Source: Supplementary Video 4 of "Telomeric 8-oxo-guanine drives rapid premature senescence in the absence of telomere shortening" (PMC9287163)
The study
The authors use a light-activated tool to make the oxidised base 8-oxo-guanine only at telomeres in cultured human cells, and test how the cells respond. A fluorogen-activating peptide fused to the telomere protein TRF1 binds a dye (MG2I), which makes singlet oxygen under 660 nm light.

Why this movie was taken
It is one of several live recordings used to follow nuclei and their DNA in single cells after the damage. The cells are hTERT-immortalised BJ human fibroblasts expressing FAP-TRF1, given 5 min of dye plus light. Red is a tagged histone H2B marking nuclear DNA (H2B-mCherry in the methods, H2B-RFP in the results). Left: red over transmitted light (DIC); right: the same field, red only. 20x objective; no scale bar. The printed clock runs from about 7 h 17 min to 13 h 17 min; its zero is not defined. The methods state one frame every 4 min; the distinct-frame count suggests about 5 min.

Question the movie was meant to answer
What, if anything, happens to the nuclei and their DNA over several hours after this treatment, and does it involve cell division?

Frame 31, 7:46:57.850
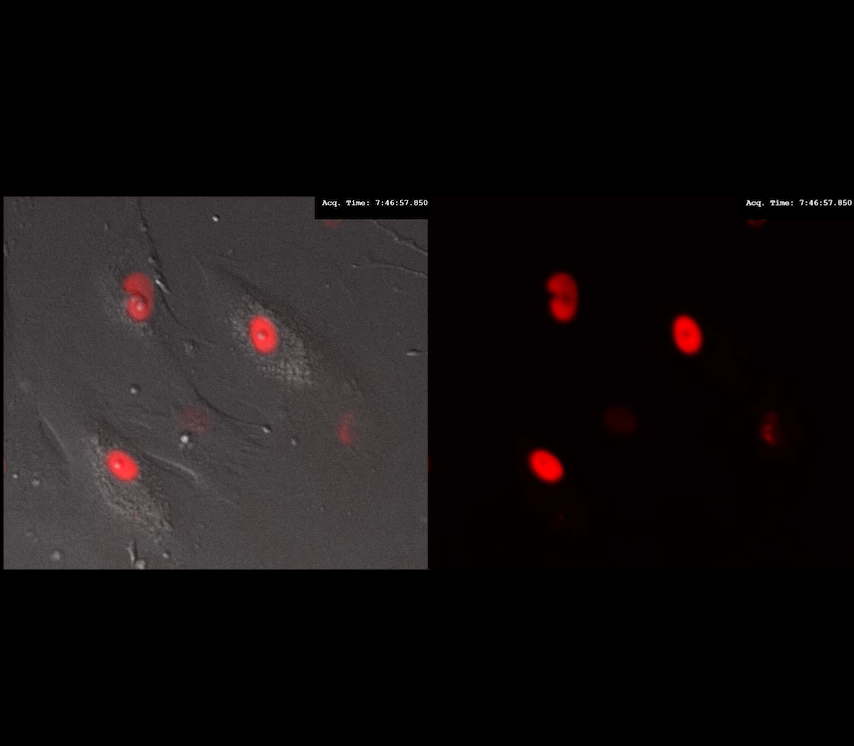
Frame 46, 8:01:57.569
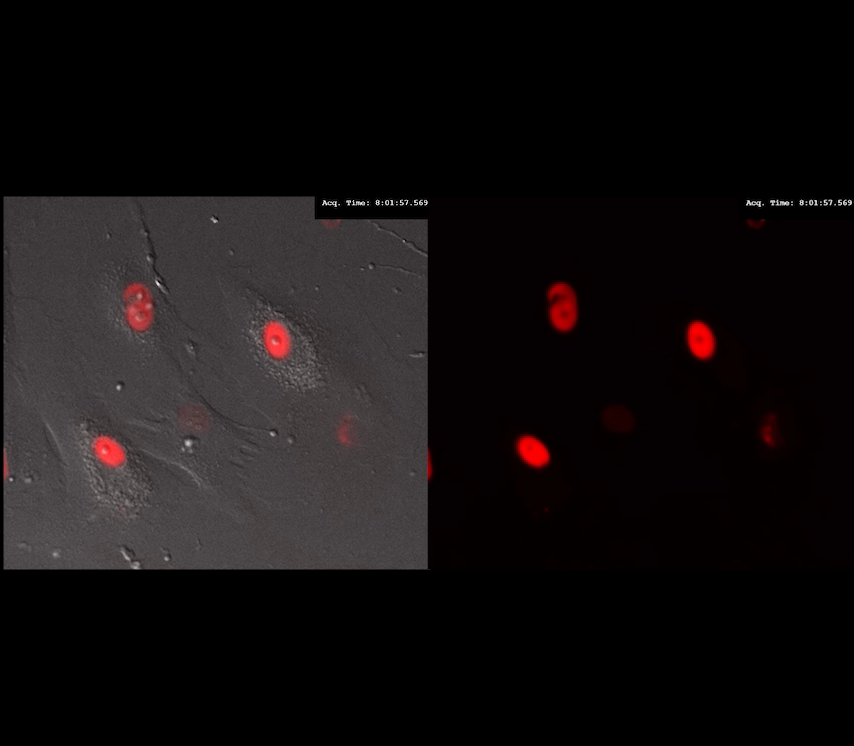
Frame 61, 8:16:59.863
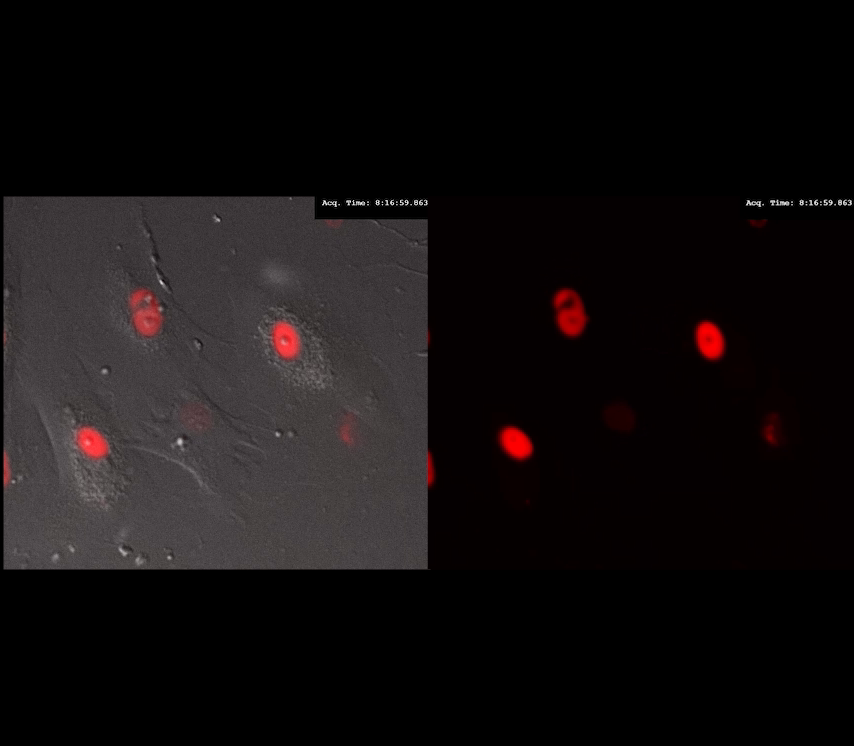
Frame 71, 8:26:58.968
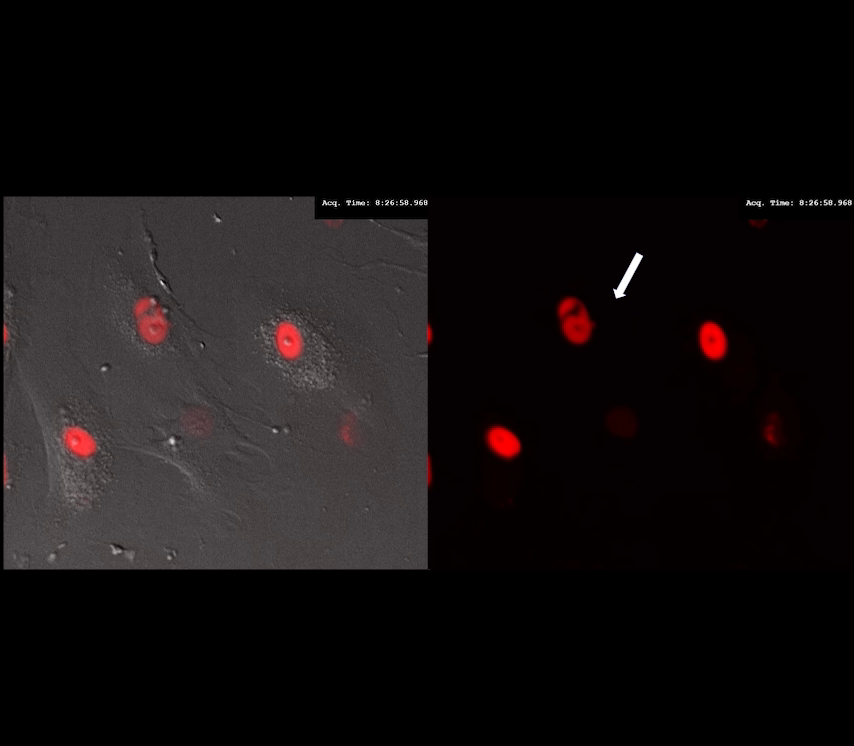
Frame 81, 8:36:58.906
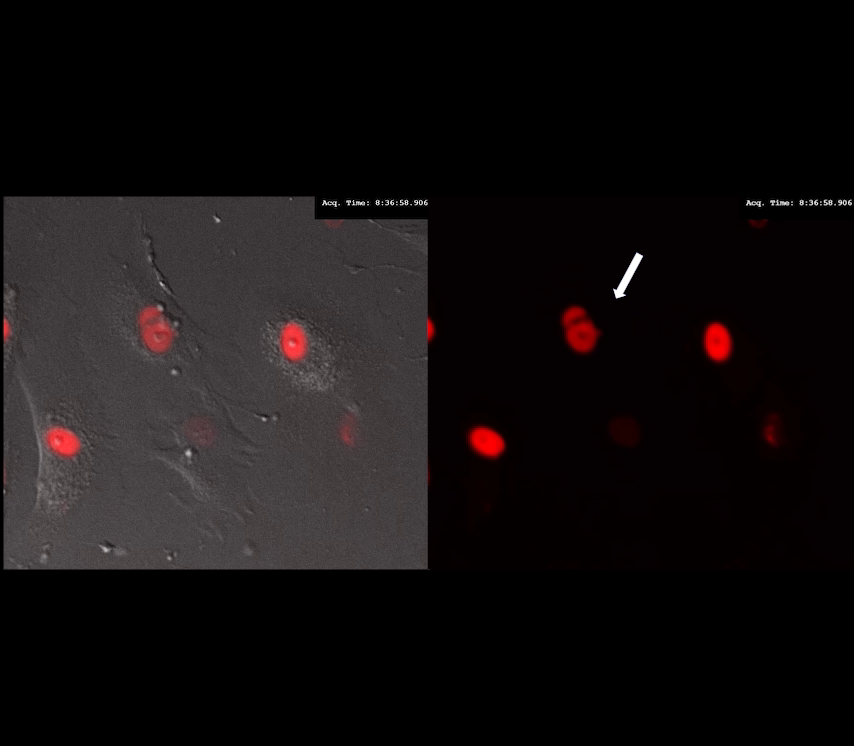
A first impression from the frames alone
A cleft crosses the nucleus: closes behind, nearly ringed by chromatin, then opens on the opposite side. Seen: the notch deepens, becomes a pocket almost ringed by H2B (about 8:07-8:27), its original mouth fills in, the far rim thins to a waist and the cleft opens there, then it closes by about 8:57. The granules hardly move relative to the dish during the early crossing, so the nucleus seems to travel over them. Inference: either a travelling imprint, with the nucleus riding over a bump and closing behind it, or a true infolding, briefly ring-shaped, with lobes that overlap or rejoin. The lobes end as one smooth body with no fission, so a somatic interphase nucleus tolerated a near-complete passage of material across it within about 1.5 h. This is more unusual than the bud and is not explained by the background.

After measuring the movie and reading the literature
A nucleus slides past debris and re-smooths
In one human fibroblast a deep dent crossed the nucleus from one edge to the other in about an hour and closed behind itself, probably as the nucleus slid past a small clump of debris later left outside the cell, without splitting the nucleus or losing measurable histone signal.

Nothing in these data gives height, shows the nuclear envelope, or compares treated with untreated cells, so cause and three-dimensional form are untested. What follows is one nucleus in one movie; none of three others opened shows the same.

A fibroblast nucleus acquires a notch on its left side. It deepens into a pocket nearly surrounded by chromatin, moves across, opens on the right and closes. The first reader described this correctly. The H2B deficit passes in order from left (0.26, f38) to middle (0.34, f53) to right (0.32, f78) while the left mouth refills; the deep phase lasts about 55 min. Total H2B stays within about 1%, so chromatin was displaced, not lost or out of focus.

What makes the dent? Early on, notch and granule g1 barely move in the image while the nucleus slides past. Two findings complicate a simple story: g1 is 3-10 px from the pocket, and g2 crosses bright chromatin with no dent. Later the granules gather with a fuzzy mass at the cell margin, which stays fixed when the cell leaves. I infer a debris clump on or under the cell whose less refractile part indented the nucleus.

Did material pass right through? Probably not. An empty hole, blurred by the nuclear edge width, should read 0.04-0.15; the pocket reads 0.28-0.33, and fits modestly prefer about 70% depth. As a control, truly empty gaps of 11-14 px in Videos 1-3 read 0.02-0.11, close to prediction. But three readings of a gap between a bright and a dim nucleus in this movie exceed prediction (0.12-0.64 v 0.01-0.29), so haze may add to the residual. A tilted full-thickness cleft remains possible.

The source paper uses what appears to be this cell as its blebbing example. The cleft is visible in Fig. 2i but unmentioned in the passages read; Extended Data Fig. 3 shows only fixed cells. The behaviour is known: fibroblast nuclei bypass microposts by transient deep invaginations and can look pierced when riding over a post (PMC9376816). This is a natural-looking case of a known kind, not an unusual feat.

One point is worth keeping. The bleb first appears at f53, as the cleft reaches mid-nucleus. The measuring box also rises on the opposite side as the nucleus changes shape, and timing in one cell cannot show cause. Counting such events with and without treatment, in z-stacks with a lamin marker, would settle it.

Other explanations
1. True cytoplasmic infolding, or an oblique full-thickness cleft, whose lobes overlap or rejoin. For: it opens at one edge, then the other; the nucleolus shifts into the lower lobe; the first notch faces granular cytoplasm; haze could explain some of the residual H2B. Against: residual H2B exceeds the empty-hole prediction and smooth closure would need sliding or fusing lobes. About 28%.

2. Intracellular vesicles pushed past the nucleus and later shed. For: start among perinuclear granules. Against: they end as static debris outside the cell. About 9%.

3. Optical shading by the granules. Against: g2 casts no deficit; integrated H2B unchanged. About 2%.

4. Nucleolar movement. Against: nucleolus seen separately while the pocket crosses. About 1%.

A specific effect of telomeric 8-oxoG is a separate question and cannot be judged: no untreated movie.

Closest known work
PMC9376816 (opened) is the nearest. Same: nuclei of migrating fibroblasts form transient deep invaginations around microposts over tens of minutes and keep their oval shape; nuclei riding over post tops look as if posts pass right through them in low planes; its oil-drop model shows apposing surfaces meeting in the wake; rupture is rare (about 5%). Different: engineered posts, GFP-BAF confocal, NIH 3T3 and other lines. Left as new: only that one treated BJ nucleus did this beside what seems to be natural debris, and that its bleb appeared during the passage.

Abstracts only, not opened: PMC5578258 (DNA-poor slits in PC3 nuclei on pillars; fixed); PMC10120019 (lipid droplets deform hepatocyte nuclei); PMC3206950 and PMC8774169 (interphase nuclear budding, blebs and tubes).

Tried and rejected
Focus change and bleaching: rejected by conserved integrated H2B. Granule shadow: rejected, g2 lies over bright H2B. Chromatin-free vertical hole: disfavoured; the control works on empty gaps in Videos 1-3 but under-predicts 3 of 3 bright/dim gaps in this movie, and the 3 px gaps in Video 3 fitted with sigma 0.5 are probably an on-screen object such as the scale bar and were not counted. Dish-drift registration failed in most later patches, so 'still relative to the dish' rests on the quiet patch at f13-53 (shifts up to about 1 px). The granules' membership of the final clump is traced by eye, and clump template scores before f224 are too low to use. The automatic pocket screen is confounded by edges, overlap and mitosis, and gave neighbour 1 a low 0.08 at f298 on overlap. Micrometre scaling rejected.

